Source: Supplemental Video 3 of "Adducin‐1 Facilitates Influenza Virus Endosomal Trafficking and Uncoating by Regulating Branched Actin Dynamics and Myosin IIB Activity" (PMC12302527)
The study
The authors ask what the actin-capping protein Adducin-1 (ADD1) does during influenza A virus entry. They compare wild-type (WT) pig kidney PK-15 cells with PK-15 cells in which ADD1 was knocked out by CRISPR/Cas9 (ADD1-KO).

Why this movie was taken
To follow virus particles in living cells over a long time course. Cells are labelled with DiOC18, a lipophilic membrane dye (green). Virus (swine H1N1 strain HuB) is biotinylated and tagged with streptavidin quantum dots emitting at 605 nm (red); in the general protocol it is bound to cells on ice, then cells are warmed to 37 °C. Confocal imaging, four panels: top left WT without virus, top right ADD1-KO without virus, bottom left WT with virus, bottom right ADD1-KO with virus. White arrows appear in the virus panels; the paper does not say what they mark. Stated sampling is 51 frames, one every 3 min, over 2.5 h; the file holds more frames than that. Printed clock (h:min:s) runs from 00:00:00 to 02:29:31. No scale bar seen.

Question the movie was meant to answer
Where are the virus particles in the cells over time, how do they move, and does this differ between WT and ADD1-KO cells?

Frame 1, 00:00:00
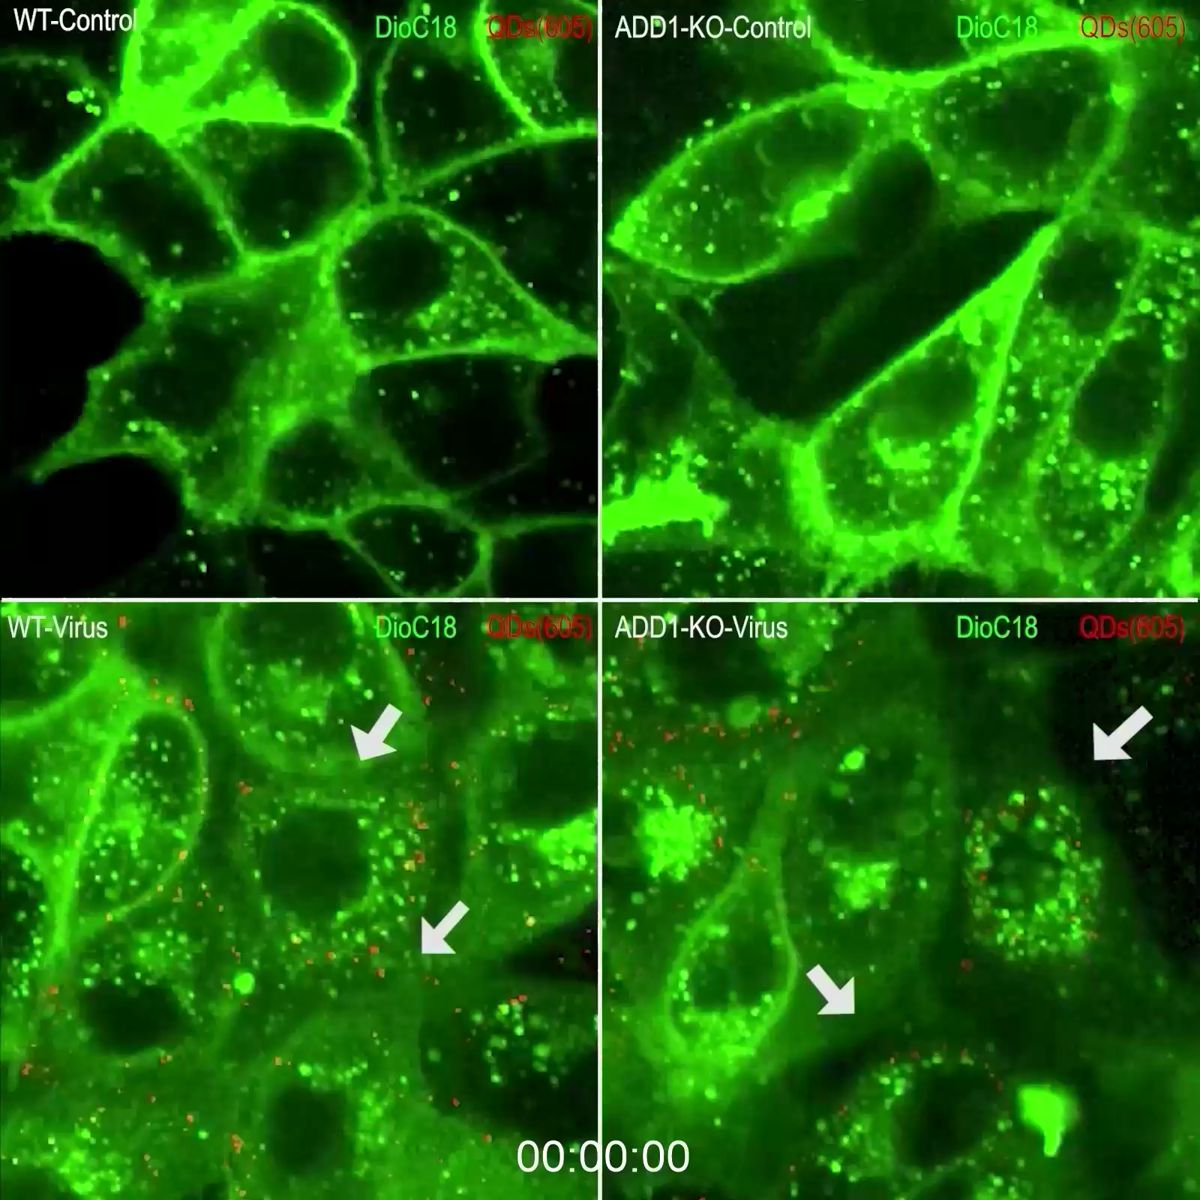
These are pig kidney epithelial cells at the start of influenza entry, a process known from other work. Haemagglutinin binds sialic acid on the cell surface, and the virion is taken up by clathrin-mediated endocytosis or a macropinocytosis-like route; in HeLa cells only the latter needed a working actin network (PMC3068995). Dynein then carries endosomes along microtubules toward the nucleus, and acid triggers fusion in late endosomes. ADD1 caps actin barbed ends and recruits spectrin to them (PMC6879651), so losing it could alter uptake or early transport. The quantum dots tag the virion's outside, so they report particles and envelope remnants, not the genome.

DiOC18 outlines the plasma membranes and has already entered vesicles, which crowd beside the unstained nuclei in both genotypes, so membrane internalisation continues without ADD1. The uninfected cells show no clear virus signal. In WT, virions are scattered, many along cell margins and some among vesicles around a nucleus; at the edge of a cell beside the dark gap, one spot already carries both QD and DiOC18 signal. In the knockout, some lie near cell borders, but one cell already has several among its perinuclear vesicles. Either uptake began before the clock started, or some virions sit on membrane just above or below this optical section. With so few cells, and about twice as many QD spots in the WT field, this is not yet a genotype difference.

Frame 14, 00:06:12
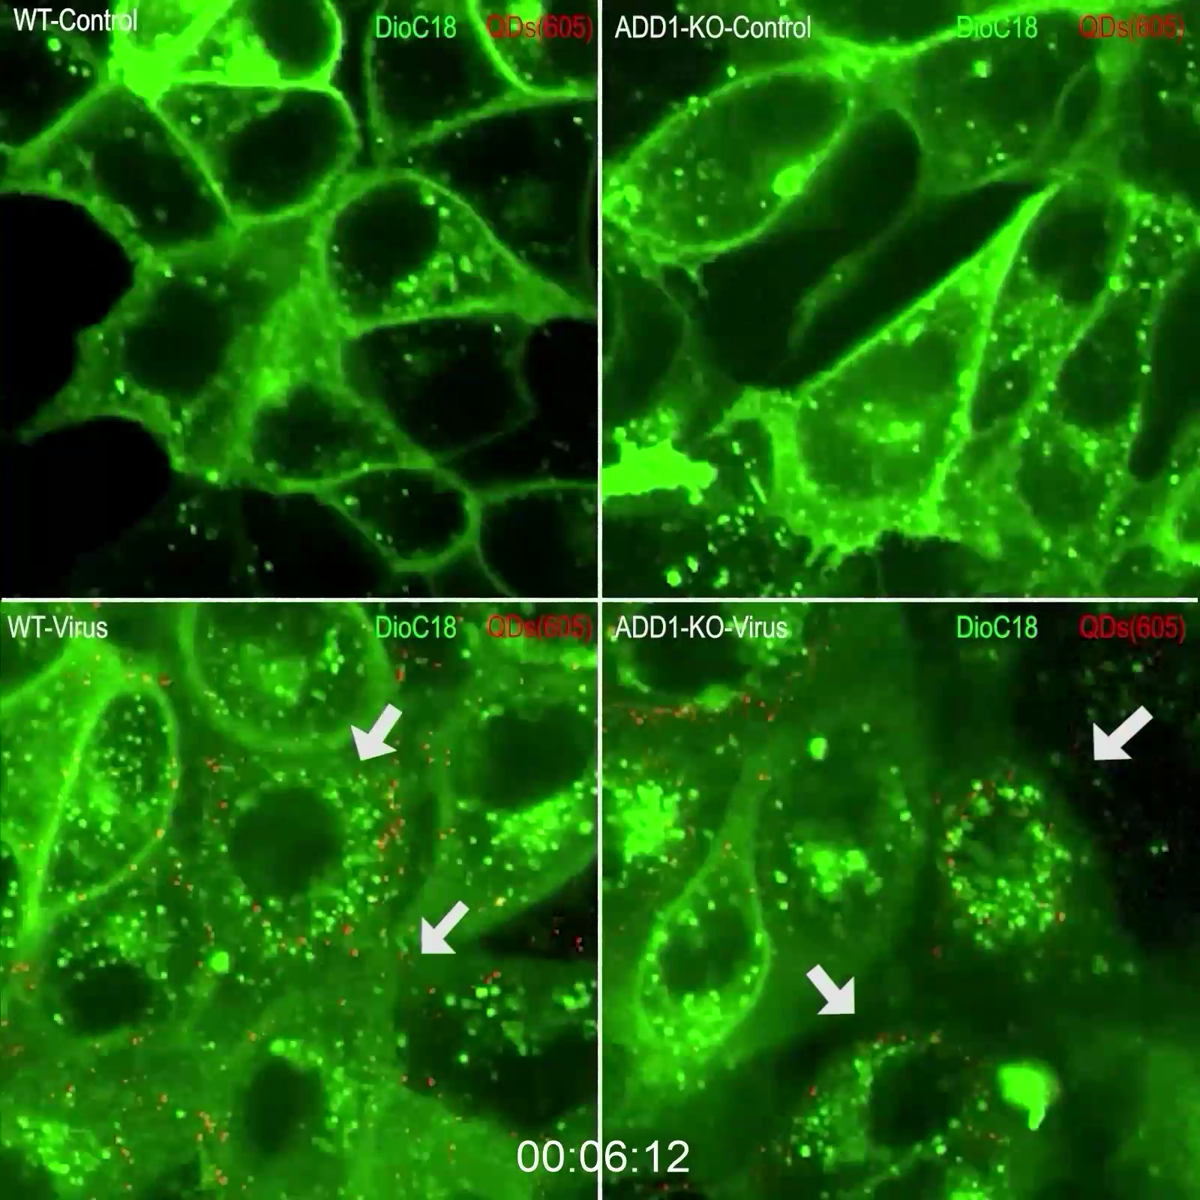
Virus entry shows no clear net progress in these six minutes. In WT, the virions still lie in the same broad places: a string beside the central cell's nucleus and scattered particles toward the cell margins, with no obvious build-up at the nucleus. In the knockout, virions remain among the perinuclear vesicles of the same cell and in a band near a neighbouring cell's border. The cells and virions in each virus panel moved together, as stage drift would cause, so this is not transport. The fields visibly renew only once, between about 3 and 4 min, too coarsely to follow a particle; dynein runs, known to take seconds to minutes, would be missed.

The uninfected knockout cells changed more: vesicle clusters beside nuclei became smaller or more compact, and one cell now shows a spikier edge. Uncapped actin could favour such protrusions, but a small focus change toward the substrate would also explain both, as well as the newly visible membrane in the dark gap.

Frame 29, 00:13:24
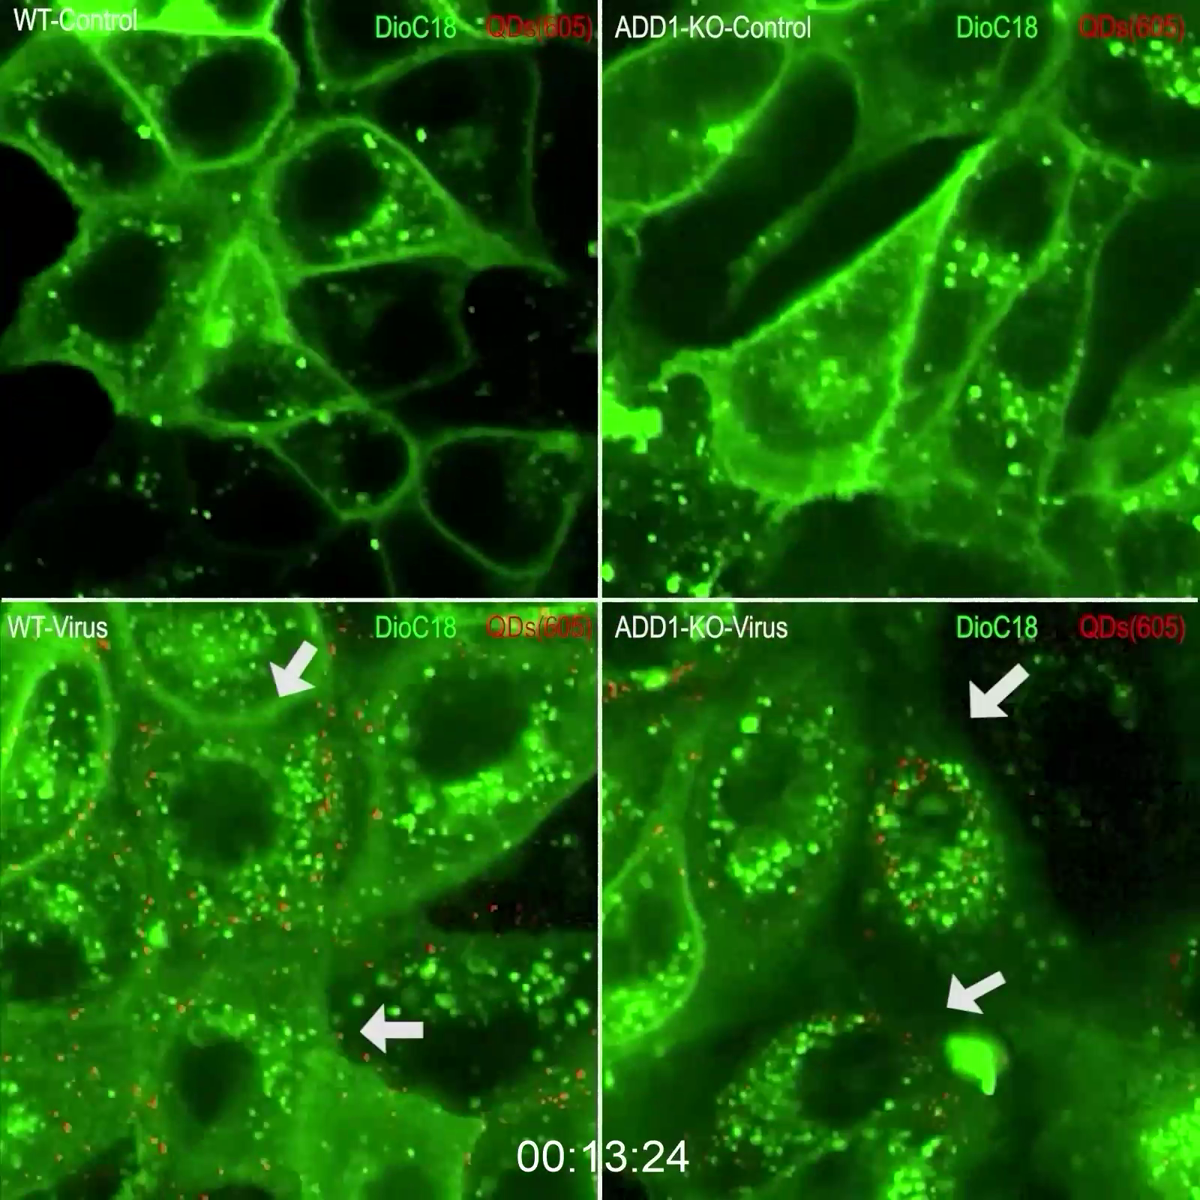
The cells are still internalising and sorting membrane, and vesicle traffic changes more than virus position. In both virus-treated panels, DiOC18 vesicles become more conspicuous around several nuclei. In one knockout cell, a compact cluster beside the nucleus gains an arc of vesicles by about 7 min and a nearly full ring by about 10 min, still heaviest on one side. Endosomes spreading along microtubules could do this, but so could a slightly different optical section. Either way, perinuclear vesicle positioning does not obviously fail without ADD1.

Virions show no clear inward wave. WT particles keep their string beside the central nucleus and their scatter elsewhere; the early virus-rich knockout cell keeps its particles among its vesicles, mostly toward one side. Many sit beside DiOC18 vesicles rather than merging with their signal, so proximity alone does not prove they share a compartment. All four fields shift together, again not transport.

The uninfected knockout cell's spiky edge has become smoother, which weakens my suggestion that the spikes reflect a stable effect of losing ADD1.

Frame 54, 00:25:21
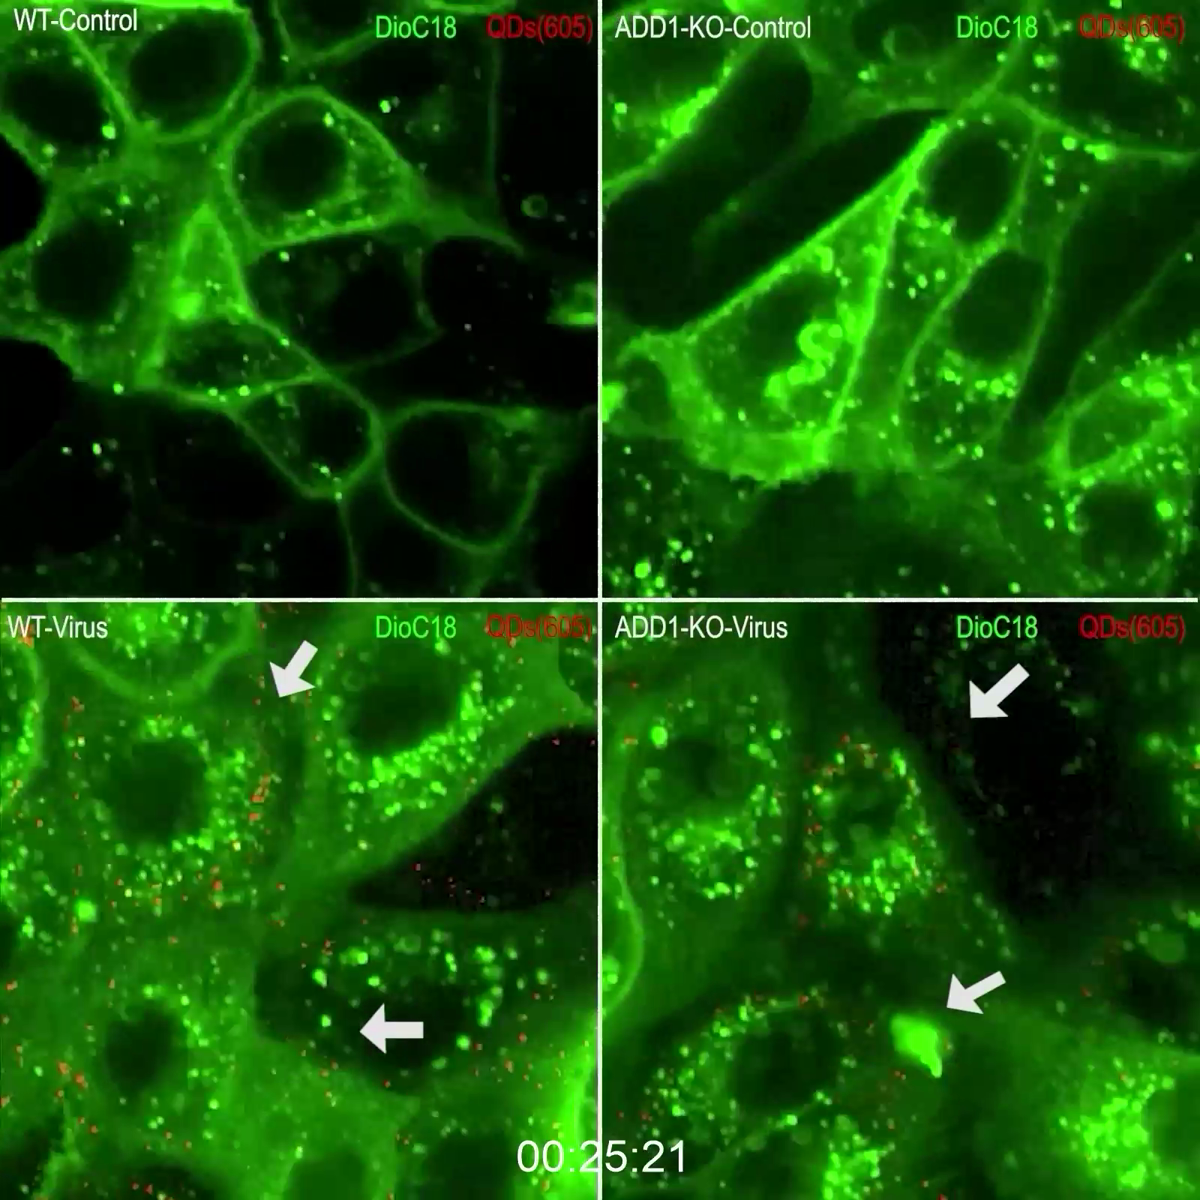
In the WT central cell, virions appear to be gathering into fewer, tighter groups without moving closer to the nucleus. By about 17 min the loose string there has condensed into a clump of QD signal, which still stands out at 25 min at a similar distance from the nucleus. Virus-carrying endosomes may be meeting or fusing, though a focus shift could also bring neighbouring virions into view together. Some puncta lie in the dark gap between WT cells, either on the substrate or on a poorly stained cell, so not every QD spot is internalised.

In the knockout, the virus-rich cell keeps its particles among and around its vesicles, with no comparable clump. One cell per genotype cannot show that ADD1 matters here.

DiOC18 vesicles in a WT cell next to the gap look larger and more separated, which fits endosome fusion. An uninfected knockout cell shows large, coiled, strongly stained membrane beside its nucleus by 25 min, so such remodelling does not require virus. The fields continue to drift together.

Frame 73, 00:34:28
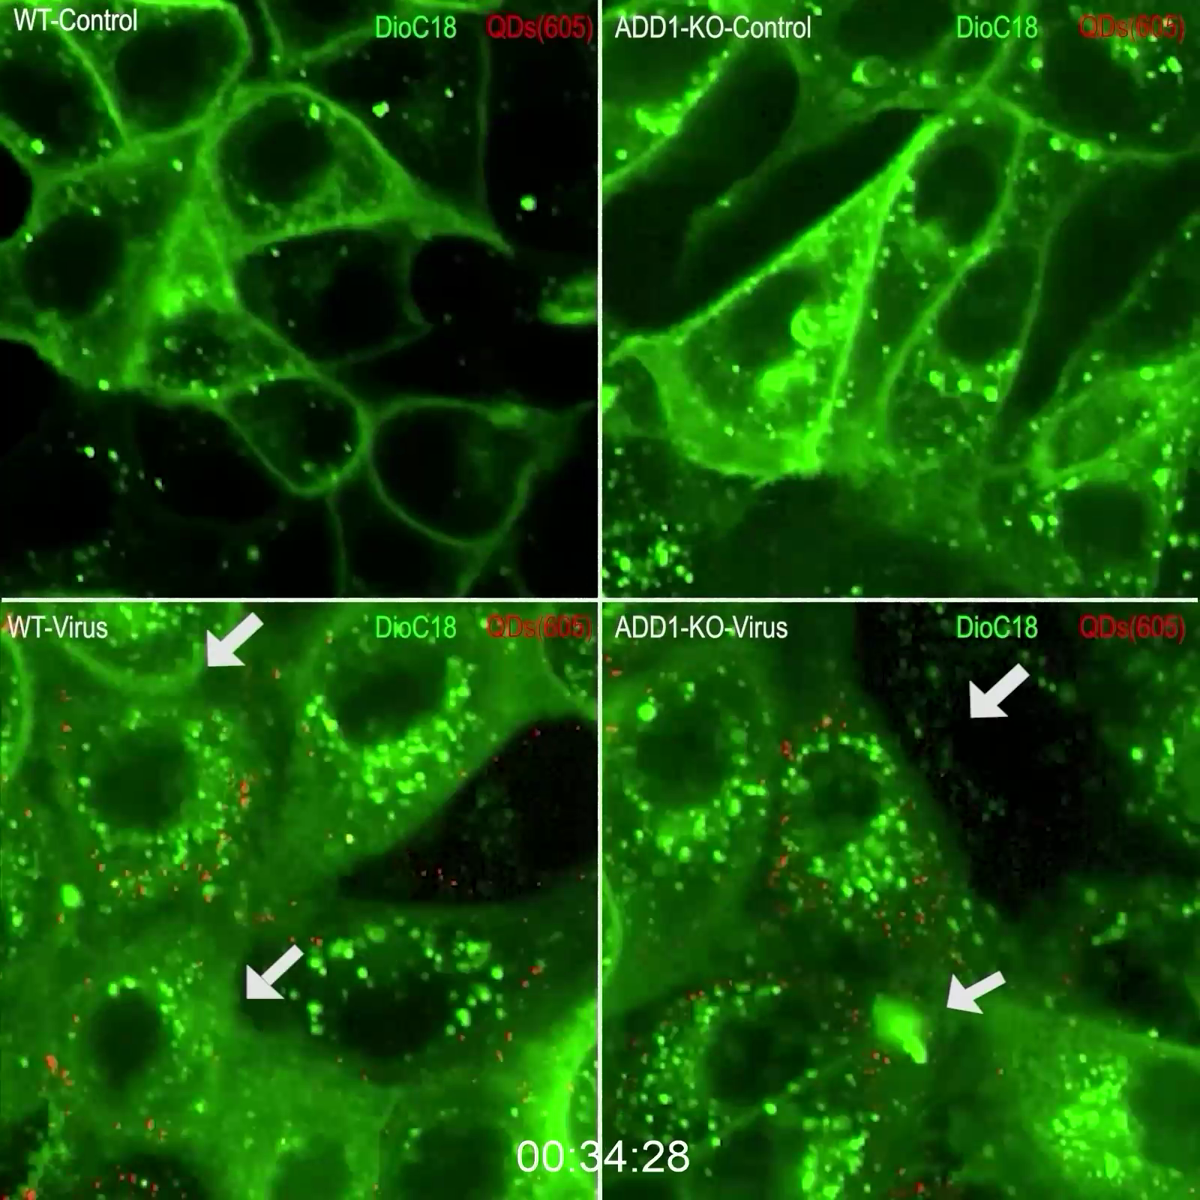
Virions in the knockout now gather too, so the grouping I saw only in WT is less likely to depend on ADD1. By about 32 min, the virus-rich knockout cell's DiOC18 vesicles form a clearer ring around its nucleus, while much of its QD signal lies along the ring's outer side, including a small new clump. This QD signal sits about a third farther from the nuclear centre than it did one sample earlier. Virus-carrying endosomes may be clustering there, separate from the brightest lipid-rich vesicles, but the single step and the sharper nuclear outline suggest that a focus shift contributes.

The WT clump stays beside the same nucleus at about the same distance, with no clear inward step. At the edge of the dark gap, the spot of overlapping QD and DiOC18 signal seen at the start is still present, as a virion held in a labelled vesicle would be, though overlap in one section does not prove it.

In the uninfected knockout cell, the coiled membrane becomes a ring and a separate patch, through remodelling or rotation out of plane. Either way, it is not virus-driven.

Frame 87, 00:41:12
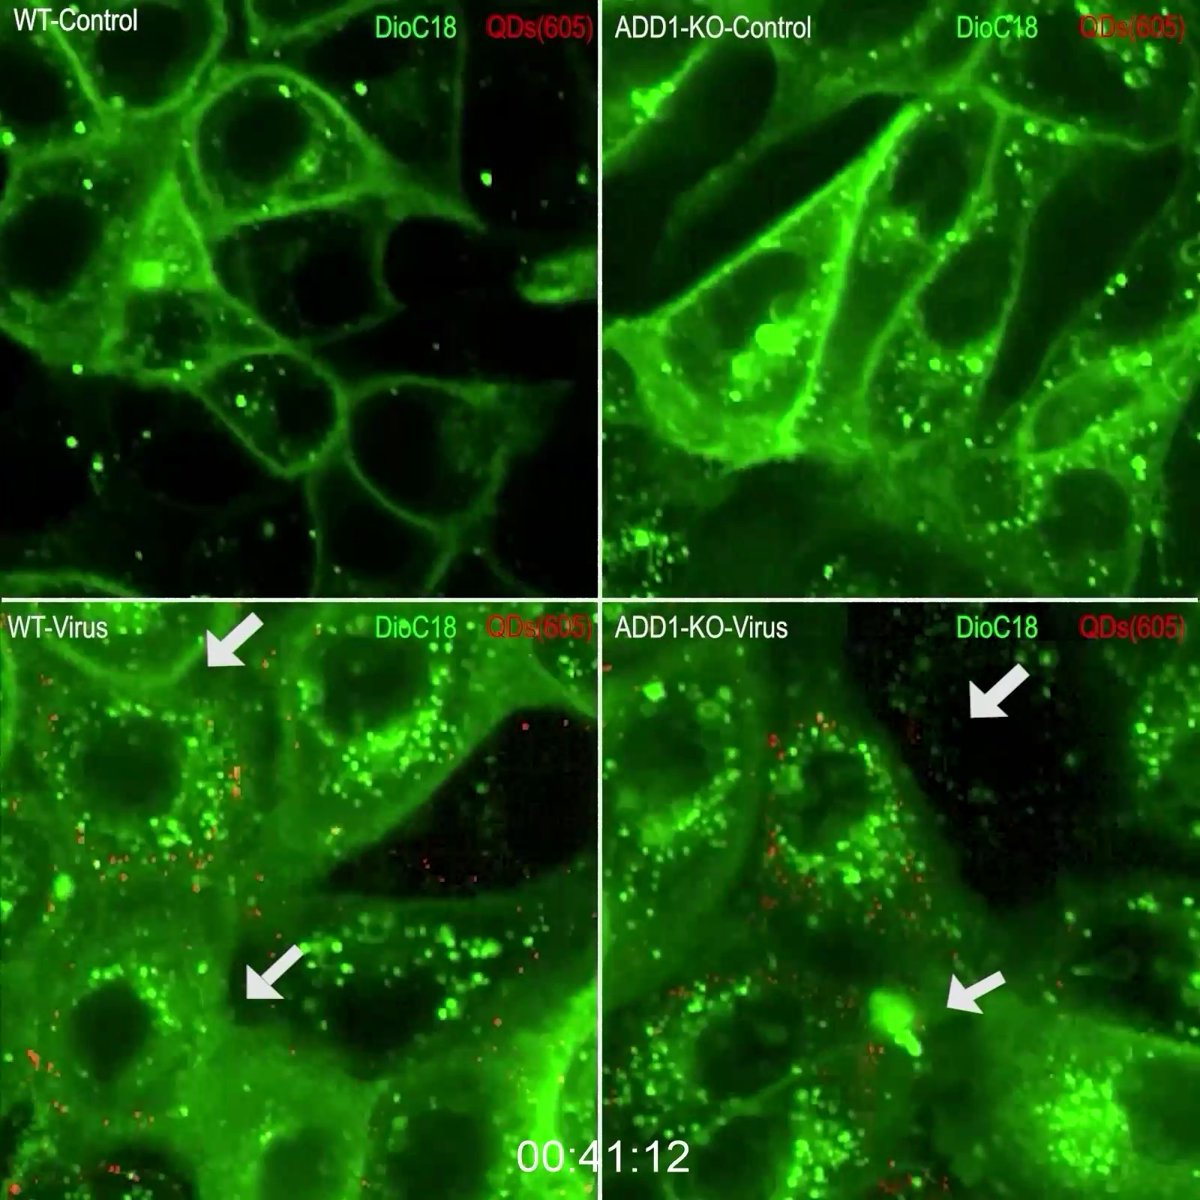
Virions hold their positions while host membranes keep remodelling, so entry again shows no inward wave in either genotype. The WT clump stays beside the same nucleus, and the knockout's QD signal still lies mainly along the outer side of its vesicle ring. These virions are probably held in slow-moving endosomes or still at the surface. The overlapping QD and DiOC18 spot near the WT gap persists too, after allowing for drift.

In the uninfected knockout cell, the membrane ring fills into a compact body by about 39 min. A neighbouring cell's row of large vesicles gives way to smaller, scattered ones by 41 min. A diffuse patch in an uninfected WT cell also becomes a compact spot, so such consolidation needs neither virus nor ADD1 loss. Membrane folding, fusion or movement through the optical section could each explain it.

The WT vesicles beside the gap now look finer again, which weakens my earlier reading of endosome fusion there and makes a focus change more likely.

